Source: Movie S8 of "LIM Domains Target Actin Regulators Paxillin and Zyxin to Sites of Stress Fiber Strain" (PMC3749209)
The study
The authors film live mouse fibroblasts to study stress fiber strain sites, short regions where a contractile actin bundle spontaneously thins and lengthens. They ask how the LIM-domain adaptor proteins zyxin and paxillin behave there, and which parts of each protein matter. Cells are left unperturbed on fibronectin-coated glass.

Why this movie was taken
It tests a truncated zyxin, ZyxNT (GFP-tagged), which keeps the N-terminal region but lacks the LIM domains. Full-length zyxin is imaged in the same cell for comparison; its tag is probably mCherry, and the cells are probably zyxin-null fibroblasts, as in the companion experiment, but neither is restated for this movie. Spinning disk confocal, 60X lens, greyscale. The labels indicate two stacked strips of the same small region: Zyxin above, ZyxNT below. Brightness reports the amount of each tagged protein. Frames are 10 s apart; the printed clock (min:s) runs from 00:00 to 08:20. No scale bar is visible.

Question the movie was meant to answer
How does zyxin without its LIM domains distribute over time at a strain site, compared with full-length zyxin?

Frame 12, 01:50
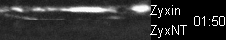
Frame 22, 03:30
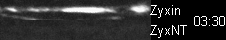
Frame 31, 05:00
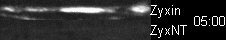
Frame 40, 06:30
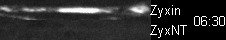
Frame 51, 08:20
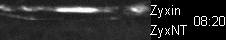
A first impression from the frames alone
The adhesion loses zyxin unevenly, mostly from its outer half, and keeps it longest at the end that meets the stress fiber. In the close-ups the plaque starts evenly saturated. Its outer end draws back as the strain site loads (frames 8-12), then the outer and upper part greys from about frame 18. By frames 45-51 the brightest zyxin is a small spot or oblique strip at the fiber-facing end. Uniform bleaching should dim the plaque in proportion and would not by itself favour one end, although a thicker starting end under saturation could look this way. The notes report total plaque loss but not this polarity. Zyxin retention in adhesions is known to depend on tension. A possible reading is that load becomes confined to the fiber attachment while the rest of the adhesion unloads or disassembles.

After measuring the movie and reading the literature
Adhesion's one-ended fading is mostly inward creep
In one film, a cell's anchoring patch seems to lose the protein zyxin from its outer end, but an inward shift of one to two pixels plus nearly even dimming of an overexposed patch accounts for most of it.

First, what could not be tested: this is one adhesion in one film, clipped and cropped early, with no second marker, traction map, fixed landmark or unstrained adhesion for comparison. Cause and mechanism are untested.

At the right of the strip sits a large zyxin patch, presumably the focal adhesion anchoring the strained fiber. The first reader saw it fade from its outer half and stay bright where it faces the fiber. In fixed image coordinates that is real: pixels starting equally bright (180-230) keep 0.66 at the inner end but 0.22 and 0.44 at the upper and lower outer rim. Neither overexposure nor display contrast creates that difference. The late bright spot is also real.

The biological reading does not hold up well, because the patch is not stationary. Its interior pattern, matched with the outline excluded, moves inward by 1.25 pixels between frames 26-30 and the end, and by 0.75 from frames 32-36. With the best shift undone, retention from frames 26-30 is 0.72 inner, 0.74 middle, 0.73 and 0.76 outer; from frames 1-5 it is 0.50, 0.48, 0.47 and 0.44. Inward creep moves the outer border in and cancels the retreat that dimming would cause at the inner border, so together they look like one-ended loss. The late oblique strip is internal structure revealed as clipped pixels fall from 32 to about 1. A streak just below moves left as well, by about 2.5 pixels, so drift or shared flow is as plausible as sliding.

The link to strain is also weak. The outer rim was down 15% by frames 6-7, before the flash, and the outer end lies beyond the crop early on.

Several measurements go against me. Early fits exceed scatter (rms 11-17 against 8.9). For frames 20-24 the pattern gives a smaller shift than the fit, leaving a 10-15% outer deficit. Choosing the shift by best fit tends to even out regions. The outer edge softens slightly more than the inner. Movie S4, the only comparable film of five opened, shows the opposite at onset in fixed coordinates, but after a poor shift correction its outer rim keeps less (0.55-0.75 against 0.93-1.00), so it settles nothing.

The source passages read do not mention this; Fig 5F appears to omit the patch and Fig S1 shows other experiments. Inner-end zyxin bias, fast zyxin exit and inward sliding of fading adhesions are each published. I judge the polarity mainly apparent.

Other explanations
1. True polarised zyxin loss at a fixed position (first reader's reading): about 10%. For: matched-brightness pixels; early misfit; residual 10-15% outer deficit at frames 20-24; shift-corrected Movie S4 also leaves the outer rim lower, with a poor fit. Against: interior pattern moves and corrected retention is nearly flat; in fixed coordinates Movie S4 is opposite at onset; outer loss precedes the flash.
2. Stationary uniform bleaching seen through saturation: under 3%. Excluded by the matched-brightness test and no-shift fits.
3. Outer half tilting out of focus: about 5%. Relative edge steepness from frames 32-36 to 47-51 falls 0.145 -> 0.129 outer and 0.182 -> 0.170 inner: a slight outer softening, too small to explain the loss.
4. Stage drift as the source of the displacement: not separable from sliding; the lower streak moves the same way. It would make the finding more trivial.
5. Load confined to the fiber attachment: untestable here; no traction, actin or second adhesion marker.

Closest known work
Nearest, PMC11217342 (opened at passages): adhesions slide centripetally and disassemble after a local burst of contraction. Same: inward movement with fading. Differs: optogenetic KANK1; here sliding is not proved.
PMC7841166 (opened at passages): in U2OS adhesions zyxin and VASP extend further at the tail, paxillin at the head. Same: zyxin biased to the inner end. Differs: static, no strain site.
PMC6639384 (opened at passages): stably bound paxillin and vinculin mostly in the proximal half where actin enters; cites early zyxin/VASP exit. Differs: polarity not mapped for zyxin loss.
PMC3767655 (opened at passages): after ROCK inhibition zyxin and VASP leave fastest (tau 7-8 min in the abstract). Differs: drug, no within-adhesion polarity in the passages read.
PMC12642665 (preprint, opened at passages): model of proximal tugging before disassembly.
PMC8112686, PMC11118565: abstracts only.
Left as new: nothing established; only an untested possibility of early outer-rim loss during a strain event.

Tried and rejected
Stationary proportional dimming: rejected. Trigger at frame 8: rejected, outer rim already down 15% by frame 6. Defocus: only slight outer softening. Outline-driven registration: checked with interior only, same shift. Repeat in Movie S4: opposite in fixed coordinates; after shift correction the outer rim is lower, poor fit, inconclusive. Cannot be run here: unsaturated raw profiles, an unstrained adhesion in the same cell, a second adhesion marker, traction, a fixed landmark to separate sliding from drift.

